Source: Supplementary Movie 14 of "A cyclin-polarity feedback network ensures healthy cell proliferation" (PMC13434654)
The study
The authors disturb polarity in Saccharomyces cerevisiae with bem1-lip cdc24-lip, charge-swap mutations in the lipid-binding sites of two Cdc42 activators, and study the G1 cyclin Cln2. An auxin degron removes the normal Bem1 copy; control cells carry a wild-type BEM1 copy.

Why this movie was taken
It follows cln2-4T3S-sfGFP, a Cln2 lacking the seven Cdk1 consensus sites that form its degradation signal. Cells were arrested in G1, given auxin for the last 30 min, released for 70 min without methionine to express the cyclin from the MET25 promoter, then mounted with methionine (promoter off) and auxin. Two panels: A probably BEM1 control, B probably bem1-lip cdc24-lip (this movie's full legend was not available). By analogy with related movies: green, the cyclin; magenta, Pus1 (nucleoplasm); white, overlap; z-projections. Clock in hours:minutes, 0:00 to 2:00, 13 frames (about 10 min apart if even). Scale bar probably 5 µm.

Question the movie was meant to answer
Where in the cell is this Cln2 mutant protein, and does its location or level change over time in control and polarity-mutant cells?

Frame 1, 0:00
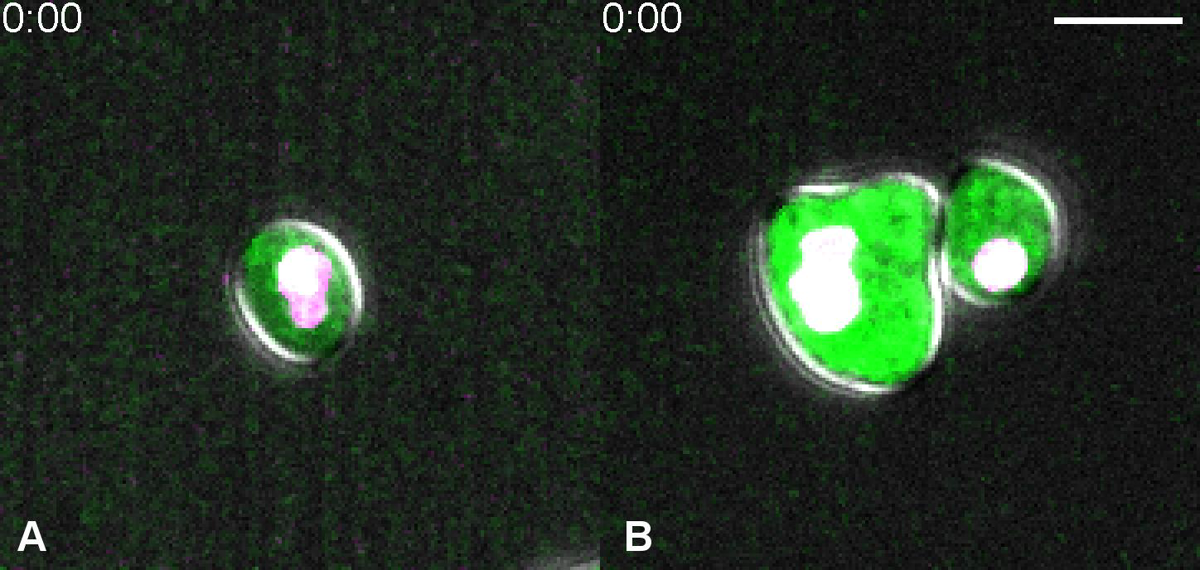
Cln2 is a G1 cyclin that activates Cdk1 to start budding and drive entry into S phase. Normally Cdk1 phosphorylates Cln2 itself, marking it for SCF-Grr1 ubiquitination and rapid destruction. Cln2-4T3S lacks those sites and cannot bind Grr1 [PMC3405998], so with MET25 now shut off by methionine, any lasting signal should mostly be protein made earlier, lowered by growth and division as well as by residual turnover. Bem1, a scaffold, and Cdc24, the exchange factor it binds, activate Cdc42 at the membrane partly by binding lipids. The charge-swap mutations weaken that anchoring, so the movie asks whether Cln2's location or level depends on polarity when its phosphodegron is missing.

At the start, the presumed control and the smaller presumed mutant cell concentrate the cyclin in the nucleus, at least 1.5 times as bright as the cytoplasm beside it. The control is a small oval cell with no clear bud, faint cytoplasmic cyclin and a two-lobed Pus1 signal, one lobe poorer in cyclin. The large, misshapen presumed mutant is so full of cyclin that both its nucleus and most of its cytoplasm saturate the display, so nuclear enrichment cannot be judged there; it has probably kept growing without making a proper bud. Expression before filming thus varied between cells, and no cell shows a cortical cyclin patch.

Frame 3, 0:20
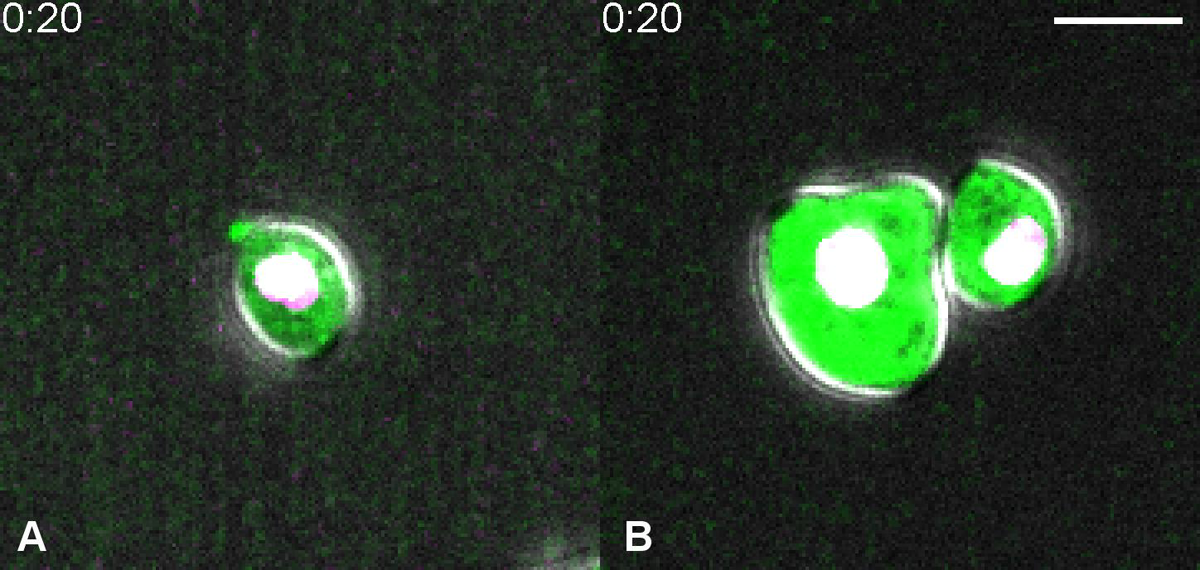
The presumed control cell is budding, and the stabilized cyclin is accumulating. Cyclin reaches one pole of this cell by 0:10 and fills a tiny bud there by 0:20, so its Cdc42 machinery can still focus growth at one site. The bud looks brighter than most of the mother's cytoplasm, which could mean local enrichment or simply fewer organelles excluding the protein; this view cannot separate them. Neither presumed mutant cell makes a bud or cortical cyclin patch, consistent with weakened polarity, though 20 minutes is short.

Cytoplasmic cyclin rises despite methionine, most clearly in the two smaller cells; the smaller mutant's rise is already complete by 0:10. Leftover MET25 transcripts and sfGFP still maturing probably feed this rise, with the missing phosphosites slowing destruction. The control's nucleus also fills, its cyclin-poor side shrinking. In the smaller mutant the cytoplasm brightens until it nearly matches the nucleus; because the nucleus is at the display limit, export and simple cytoplasmic gain cannot be told apart. The large mutant's two-lobed nucleus becomes round and the control's more compact, so those lobes were probably temporary deformations or orientations of single nuclei rather than division.

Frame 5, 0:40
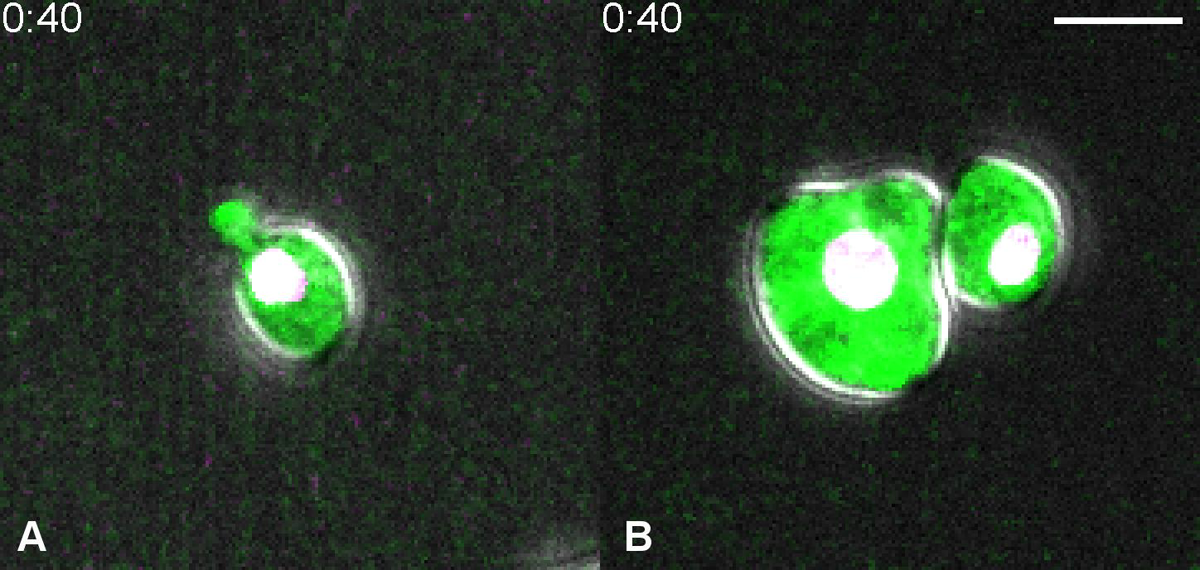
The presumed control cell keeps channelling growth into one bud, which enlarges from a tip to a small round compartment by 0:40. Its cyclin is still accumulating, in both cytoplasm and nucleus. Stabilized cyclin fills the bud and neck without forming a cortical patch, as expected for protein moving freely through shared cytoplasm. The nucleus becomes compact and lies on the neck side of the mother, perhaps drawn there by astral microtubules. It remains single, supporting the earlier view that its lobes were not division.

The presumed mutant cells still make no bud. Both enlarge slightly, the larger one mainly on the side away from its neighbour, so they can still grow but do not focus that growth. The larger cell's cytoplasmic cyclin has passed its peak: darker areas, likely vacuoles or other organelles excluding it, emerge as the signal falls below display saturation, consistent with dilution, slow turnover or bleaching. The smaller mutant's cytoplasm holds about level, its rise already over. Nuclear cyclin still stands out clearly in the control and only slightly in the smaller mutant; in the larger mutant nucleus and surrounding cytoplasm are both saturated, so nuclear retention there cannot be judged.

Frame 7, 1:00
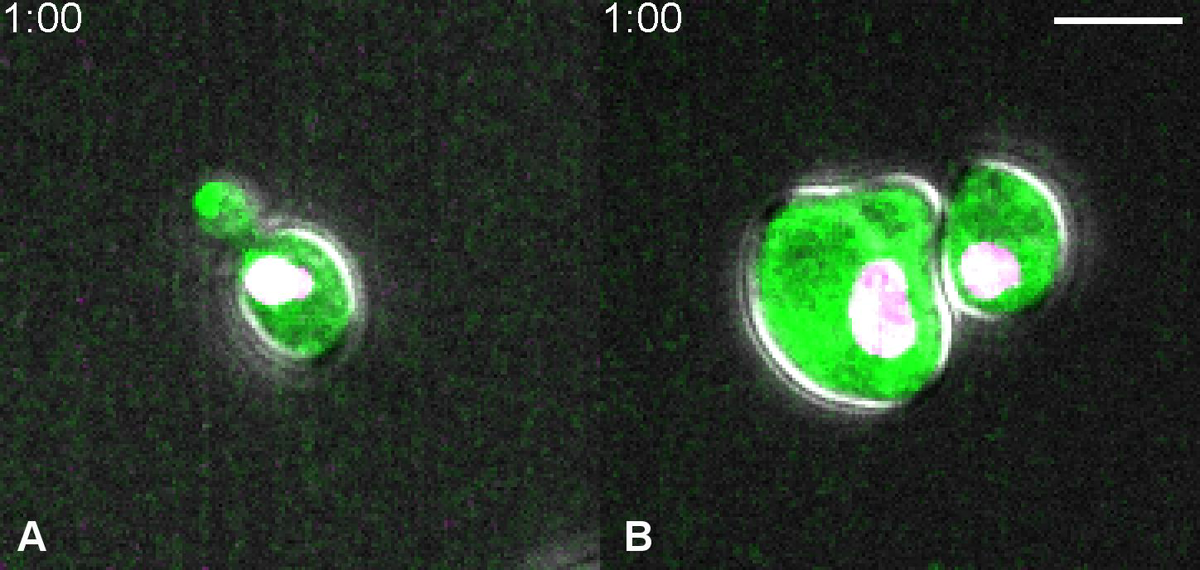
Stabilized Cln2 is now declining in both presumed mutant cells, and their nuclei no longer stand out from the cytoplasm. As both nuclei fall below display saturation, the larger one proves no brighter in cyclin than the cytoplasm beside it and the smaller one only slightly brighter. Their pale overlap therefore means cyclin lies over a very bright Pus1 signal, not that it is concentrated there; in a projection some of it may even be cytoplasm above or below the nucleus. With MET25 shut off, slow residual turnover, dilution by growth or bleaching could explain the decline. Larger dark regions in the cytoplasm are probably vacuoles excluding the cyclin. The control's cytoplasm also stops brightening and begins to dim, but its nucleus stays clearly the brightest compartment.

Neither mutant cell buds, yet both nuclei move, and the larger one becomes elongated by 1:00. Microtubule forces may be acting on them without a bud to provide direction; one elongated nucleus does not establish anaphase.

The presumed control keeps enlarging its bud, so its growth remains focused. Its nucleus lengthens near the neck but does not enter. By 1:00 cyclin is brighter at the far side of the bud than near the neck, which could reflect an inherited vacuole excluding it or local enrichment; one frame cannot decide.

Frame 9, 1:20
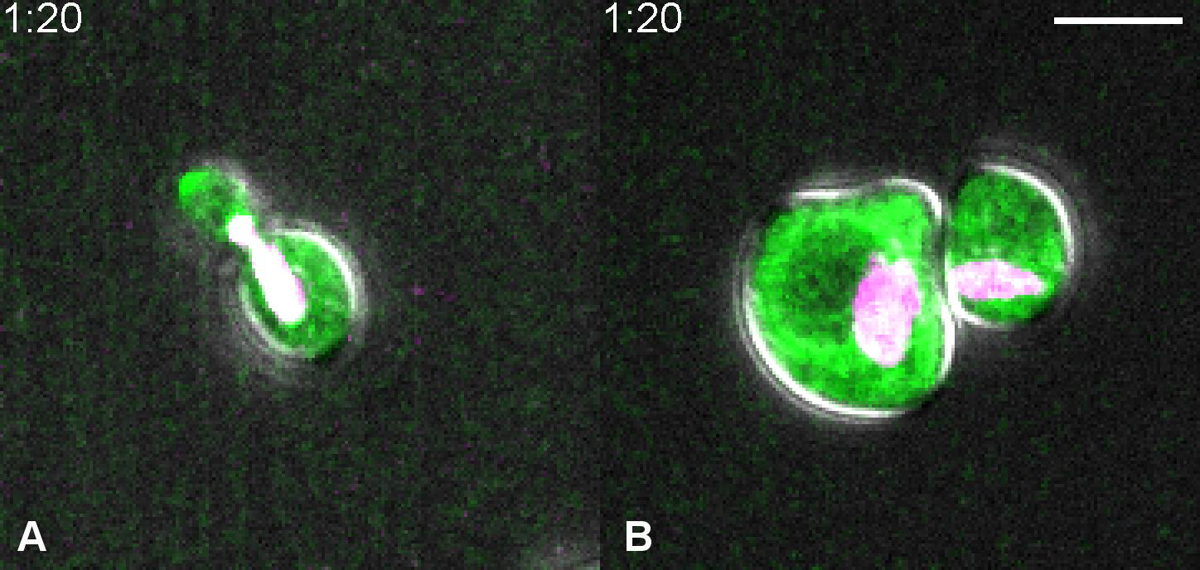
The presumed control cell has begun sending its nucleus into the bud, probably at early anaphase, as a spindle aligned by astral microtubules lengthens within the closed nuclear envelope. The nucleus stays in the mother beside the neck at 1:10, then by 1:20 is a narrow rod along the mother-bud axis with a small lobe at the neck. Stabilized Cln2 stays concentrated along the rod, about 1.6 times or more the nearby cytoplasm, so nuclear enrichment persists during this stretching while the cytoplasm slowly dims. The far side of the bud has stayed brighter since 1:00, so this is not flicker, though a vacuole nearer the neck could still explain it.

The smaller presumed mutant cell stretches its nucleus across about four-fifths of its width without a bud, suggesting that its spindle is elongating inside the mother; vacuole pressure could also deform it. The larger mutant's nucleus changes shape without lengthening steadily. Neither mutant nucleus is brighter in cyclin than the brighter, vacuole-free cytoplasm, and both compartments keep dimming together. The larger cell's cyclin-poor region expands, probably an enlarging or fusing vacuole.

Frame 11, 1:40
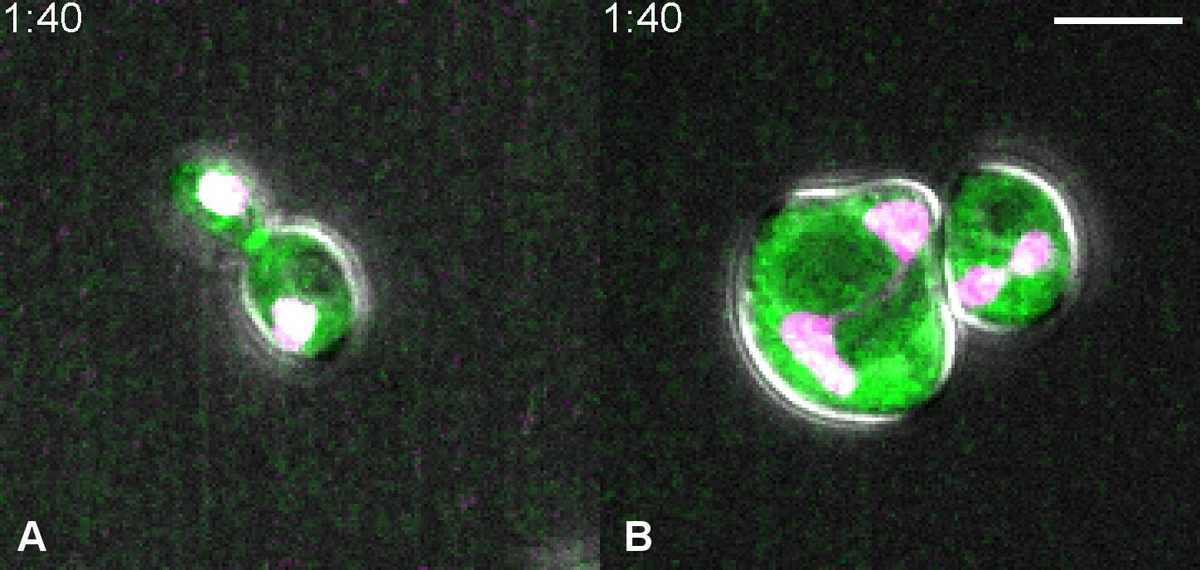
All three cells now pull their nuclei into two lobes or masses, but only the presumed control delivers one to a bud. Its rod-shaped nucleus resolves by 1:30 into separate masses in the bud and at the far end of the mother, as expected when a spindle elongates through the neck. Cyclin brightens at the neck at 1:40, perhaps as cytoplasm fills space the nucleus vacated; recruitment there is possible, but this is one frame.

The larger presumed mutant pulls its nucleus into two masses by 1:30, still joined at 1:40 by a thin Pus1-containing bridge that curves beside the vacuole-like region. The smaller forms a dumbbell, then two lobes with a narrow link. This favours spindle elongation over vacuole pressure for its earlier stretching. Anaphase thus probably proceeds without a bud, inside one cell body.

Stabilized cyclin remains concentrated in both of the control's nuclear masses, about one and a half times or more the cytoplasm beside them, so anaphase does not abolish nuclear retention there. In the mutants the nuclear masses match the brighter cytoplasm rather than exceeding it. Cytoplasmic cyclin keeps falling in all three cells, the control included.

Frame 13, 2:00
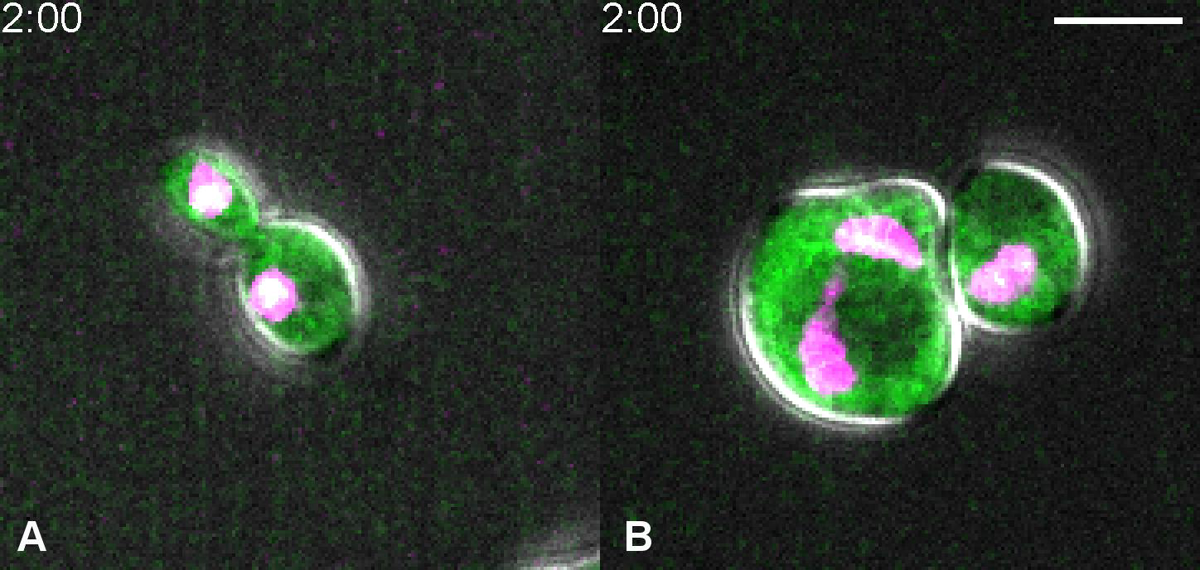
The larger presumed mutant now nearly finishes separating its nuclei, while the presumed control's two nuclei, already apart, settle in mother and bud, probably as anaphase spindles disassemble. The mother's nucleus moves back toward the neck. The neck's cyclin brightening lasts through 1:50 but fades by 2:00, so it was transient; cytokinesis cannot be confirmed.

In the larger mutant, the Pus1 bridge straightens by 1:50, then draws back by 2:00 into a tapered tail on one nucleus. Little or no Pus1 spans the remaining short gap, so the bridge has probably broken and left two nuclei in one unbudded cell, though a thread too faint to see could remain. The smaller mutant's lobes separate by 1:50 but form one bilobed mass by 2:00. Two nuclei may overlap in projection, or an incompletely divided nucleus may have recoiled, so its division is uncertain.

Nuclear cyclin now falls clearly in the control too: its brightest part shrinks from most of each nucleus at 1:30 to roughly a third by 2:00. Even so, each control nucleus remains brighter than its cytoplasm. In the mutants neither nucleus nor cytoplasm stands out, and one nucleus of the larger cell is now dimmer in cyclin than its surroundings. Nuclear concentration thus lasts to the end only in the control, with no persistent cortical patch anywhere; three cells with very different starting levels cannot show that polarity causes the difference.

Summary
Cln2-Cdk1 promotes budding and S-phase entry, while Cdc42, activated at the membrane through Bem1-Cdc24, focuses growth at one site. Cln2-4T3S lacks its degradation signal, so protein made before MET25 shut-off persists. At 0:00 the presumed control and the smaller presumed mutant concentrate cyclin in the nucleus; the larger mutant is too bright to judge. Cytoplasmic cyclin first rises, probably from leftover transcripts and sfGFP maturation, then falls in all three cells, from about 0:20-0:30 in the mutants and after 0:40 in the control.

The presumed control concentrates cyclin at one pole by 0:10, has a tiny bud by 0:20, and enlarges it. Its nucleus stretches at 1:20 and divides between mother and bud by 1:30, probably pulled apart by an aligned spindle. The presumed mutants never make a recognizable bud, although each grows by roughly a third in projected area over two hours. Both stretch their nuclei into two lobes by 1:30-1:40. The larger is probably binucleate by 2:00; the smaller ends with one bilobed mass, so its division is uncertain.

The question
Partly answered. In the control, stabilized Cln2 stays concentrated in the nucleus from 0:00 through nuclear division to 2:00, and it also fills cytoplasm and bud without a lasting cortical patch. In the mutants it occupies the whole cell, and nuclear concentration is not maintained: the smaller cell's nucleus is about 1.5 times its cytoplasm at 0:00 but only slightly brighter from 0:10-0:20, and the larger cell's nucleus is no brighter than vacuole-free cytoplasm once its signal leaves saturation at about 1:00. Pale overlap with Pus1 persists throughout, but it shows only that cyclin lies over the nucleus.

Its level changes too: cytoplasmic signal rises early, then declines in every cell, and nuclear signal falls in the mutants from about 1:00 and clearly in the control by 1:50-2:00. Growth, vacuole expansion, residual turnover and bleaching could all contribute. Display saturation, different starting levels and only three cells prevent comparing stability between strains. Without Cln2 that keeps its phosphosites here, the movie cannot show what they change. In the study's Movie 10, the control cell's Cln2 is nearly gone by 1:20, before its nucleus divides, whereas this mutant protein lasts through nuclear division; expression may differ between the two.

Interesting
Both unbudded mutant cells elongate their nuclei at nearly the same clock time as the budded control. In other work the morphogenesis checkpoint, in which Swe1 restrains Cdk1 when budding fails, delays this division [PMC7876276], so here it may be weak, bypassed or already overcome. The stabilized cyclin itself could hasten mitosis: the legend of this study's Movie 9 reports a shorter time to anaphase with another Cln2 phosphosite mutant, cln2-24A. I am fairly sure of nuclear division in the larger cell, less in the smaller. Imaging tubulin and histones, with and without SWE1 and the stable cyclin, would test this.

The control's neck brightens with cyclin at 1:40-1:50 and dims by 2:00. This could be cytoplasm refilling the neck or brief recruitment to division machinery. My confidence in recruitment is low; free fluorescent protein and a septin marker, imaged quickly, would separate these.

Nuclear concentration persists in the control but not in the mutants. Wild-type Cln2 is mostly cytoplasmic [PMC3405998], and this study's Movie 11 legend describes cln2-24A as prominently nuclear in unbudded polarity mutants, so weak polarity alone need not empty the nucleus. Overexpression in these bright cells may have outrun nuclear import or retention. My confidence in that cause is low; single planes at unsaturated settings, comparing cells matched for cyclin level, would test it.

